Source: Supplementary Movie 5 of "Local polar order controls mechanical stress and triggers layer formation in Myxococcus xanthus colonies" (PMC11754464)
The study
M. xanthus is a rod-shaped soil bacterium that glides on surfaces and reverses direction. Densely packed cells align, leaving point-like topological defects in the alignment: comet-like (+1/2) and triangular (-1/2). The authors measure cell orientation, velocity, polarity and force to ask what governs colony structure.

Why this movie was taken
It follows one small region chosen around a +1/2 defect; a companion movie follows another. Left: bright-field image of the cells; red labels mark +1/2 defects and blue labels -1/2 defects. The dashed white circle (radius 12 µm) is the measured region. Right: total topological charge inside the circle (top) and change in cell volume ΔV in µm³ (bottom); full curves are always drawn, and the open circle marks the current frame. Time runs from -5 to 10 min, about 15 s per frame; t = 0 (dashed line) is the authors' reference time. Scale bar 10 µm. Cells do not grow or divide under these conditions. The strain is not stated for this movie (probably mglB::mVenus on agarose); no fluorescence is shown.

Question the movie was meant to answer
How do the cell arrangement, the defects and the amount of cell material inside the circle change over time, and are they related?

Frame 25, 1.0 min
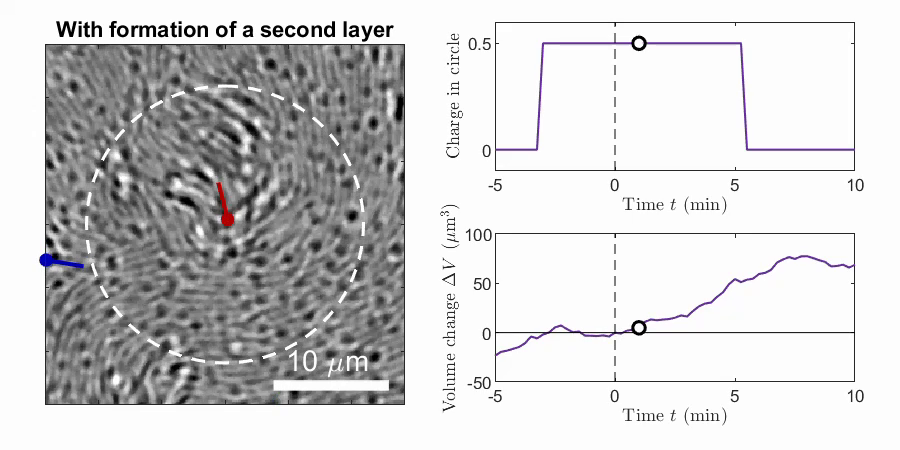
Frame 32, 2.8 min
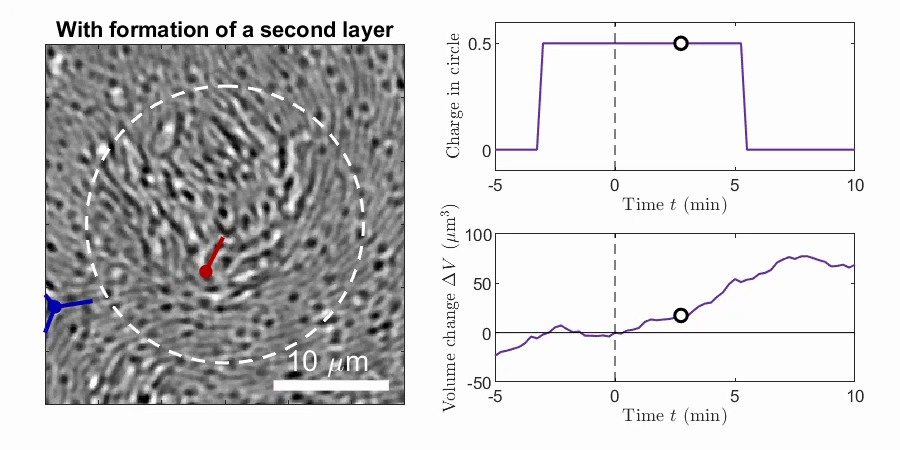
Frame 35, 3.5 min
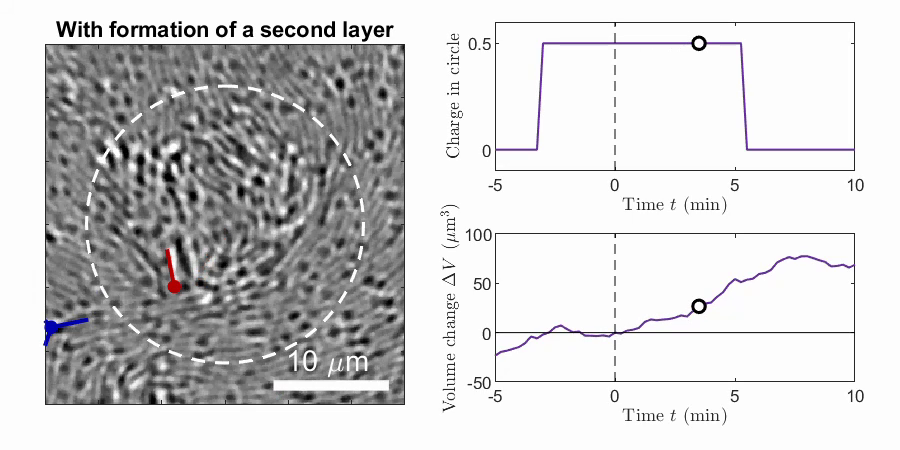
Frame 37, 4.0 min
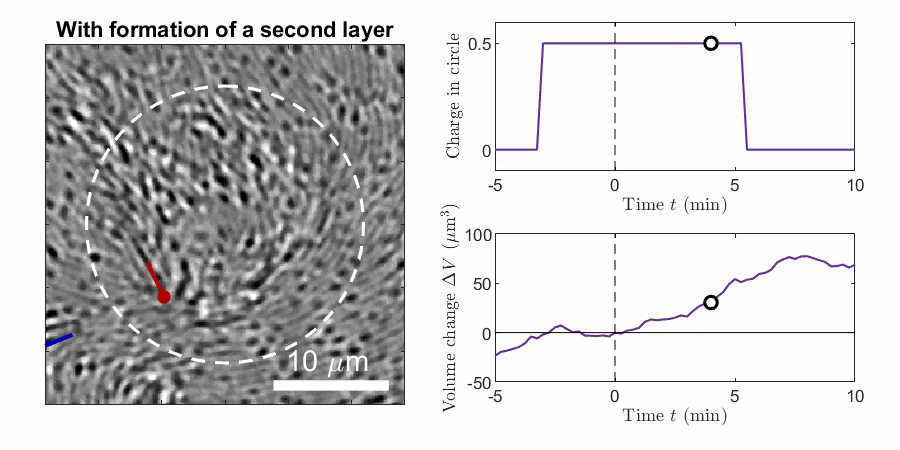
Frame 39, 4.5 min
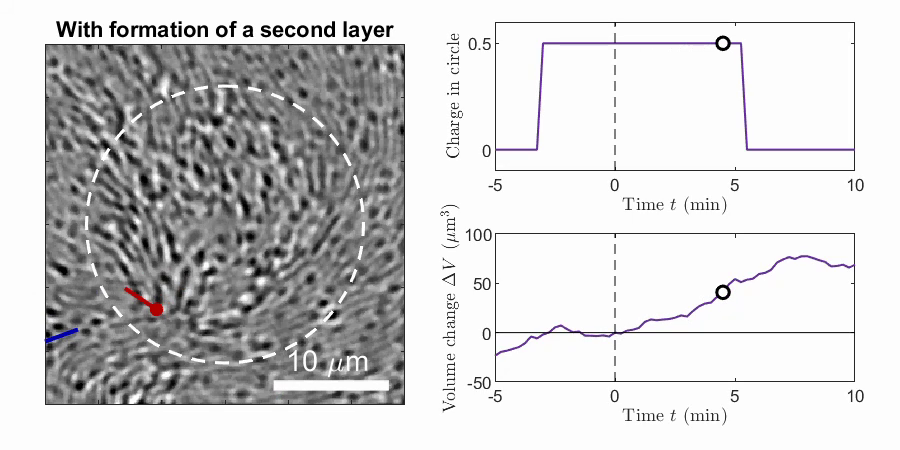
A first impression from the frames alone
The second layer spreads first and gains volume later, so its early part is probably not a true full layer. Filling about 65 µm² of bare surface added about 20 µm³, or roughly 0.3 µm per layer. At 2.8 min the high-contrast patch is about 17 µm across, roughly 225 µm² if round. At 0.3 µm it should hold near 68 µm³, but ΔV is only about 16-17 µm³, about a quarter. By 8 min the patch covers most of the circle and ΔV is about 77 µm³, which is more than half of a full layer by the same measure. No matching holes in the lower layer are visible. The early patch is therefore probably tilted or partly lifted resident cells, or a very sparse upper layer, which imported cells load later. This would make stacking a buckling step followed by a filling step.

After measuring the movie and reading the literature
Early second layer outruns calculated inflow of cells
In one movie, the patch that looks like a second cell layer spreads faster than the plotted volume rises, but that volume is a calculated inflow reset to zero when the layer appears, so it cannot tell whether the patch is only partly filled.

When gliding Myxococcus cells crowd around a comet-like defect, some climb and form a second layer. The first reader saw the layer spread before the plotted volume rose and proposed lifting followed by filling.

The decisive tests are missing. Movie 5 has no height map, and my measures of cell spacing and independent flux failed their checks.

What is seen: in 1 of 1 movie with both quantities, the patch leads ΔV. Measured by contrast, it grows from 24 µm² at 0.25 min to 136 at 1.5 min and about 170 at 3 min, while ΔV reaches only 14-18 µm³. The reader's area was too large: the ragged patch has an equal-area diameter of 14.7 µm. Contrast is not thickness, since loose monolayer passes the same threshold.

What ΔV can say is limited. The paper computes it as flow across the circle times a fixed thickness of about 0.5 µm, zeroed when the layer is already visible. It ignores earlier storage and movement within the circle. In the one control it drifts by up to 25 µm³ over 2.75 min, sizeable but less than the 31-57 µm³ shortfall.

The supplement offers an ordinary explanation. In the mean of 7 events on soft gel (read by eye), height-based volume per double-layer area, zeroed at t = 0, is about 0.09 µm at 1.5 min and 0.23 at 6 min, the same apparent deficit. From the monolayer baseline it is about 0.33 and 0.35. The authors state that cells compress first, then the surface deforms, then a layer appears.

Several results go against simply carrying that over to Movie 5. Inflow before t = 0 roughly equals what the 55 µm² gap needed, and only about 5 µm³ net arrives between closure and t = 0. Fig. S4 includes volume below its cutoff, so it does not prove a full early layer. In Movie 4 one travelling patch deepened from 0.26 to 0.37 µm while growing. Whether the early patch is made of residents depends on assumed speed: 73% of it is unreachable from outside at 3 µm/min, but 22% at 6.

Verdict: the lag is seen in one event; its cause is untested. Storage before t = 0 is the leading explanation at about 45%, and sparse lifting then filling remains possible at about 20%. The averaged area and volume curves are already in the supplement. Only the single-movie comparison is left, and interest is low.

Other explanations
1. Sparse or tilted upper layer of resident cells, filled later (first reader's idea), about 20%. FOR: fast spread; little stored inflow visible in Movie 5; bright spots in a row at frames 22-24 that might be upturned cells; 1 of 1 Movie 4 patch followed deepens. AGAINST: no height or coverage measurement here. The Fig. S4 averages can be explained without it, but do not exclude it.
2. Lower layer thinned as residents climb, about 15%. At 1.5 min 136 µm² at 0.4 µm is 54 µm³, less 14 µm³ of inflow; about a 20% drop in density would pay for it without visible holes. UNTESTED: spacing measures failed. Whether the early patch is made of residents depends on assumed speed: at 1.5 min 73%, 60% or 22% of it is out of reach from outside the circle at 3, 4 or 6 µm/min; by 2.0 min 59%, 30% or 0%.
3. ΔV error, about 10% alone. One control drifts up to 25 µm³, below the 31-57 µm³ shortfall. From about 4 min the patch crosses the circle at upper left, where a single-layer h would undercount inflow.
4. Contrast overstating the area through focus or loose packing, about 10%. Loose monolayer does trip the threshold.

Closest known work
PMC11754464 (the source paper) is the nearest and the only paper opened. Same: volume and double-layer area followed through layer formation, mean of 7 events, with compression before lifting. Different: ΔpilA cells on soft gel, height from bead brightness, and no analysis of patch area against ΔV in Movie 5. Left as new: only that single-movie comparison on agarose, which does not settle a mechanism.
PMC4208374 (search result only, not opened): mechanical forces in the planar-to-bulk transition of growing E. coli microcolonies; cells there grow.
PMC11135144 (search result only, not opened): defects in multi-layered bacterial swarms.
Copenhagen et al. 2021, Nature Physics (cited in the SI): not found by search, not read.

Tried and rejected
Independent optical-flow flux at 5 radii: rejected. It gave 42-69 µm³ of inflow by 2 min in Movie 5, which if true would remove the shortfall, but it also gave 8-70 µm³ by 2 min in the control and grew steeply with radius, so it failed its check; the control run was cut off by time at step 28 of 60.
Stripe spacing as a density readout: Fourier peaks sat near the band edge, centroids barely moved, and autocorrelation peaks were weak and inconsistent. No evidence for or against compression.
Claim in my first draft that the double layer is near final thickness from the start: withdrawn, because the Fig. S4 ratio counts volume below its cutoff.
Movies 4 and 7 as tests of nucleation: Movie 4's patch pre-exists and travels; Movie 7 gives integers only.

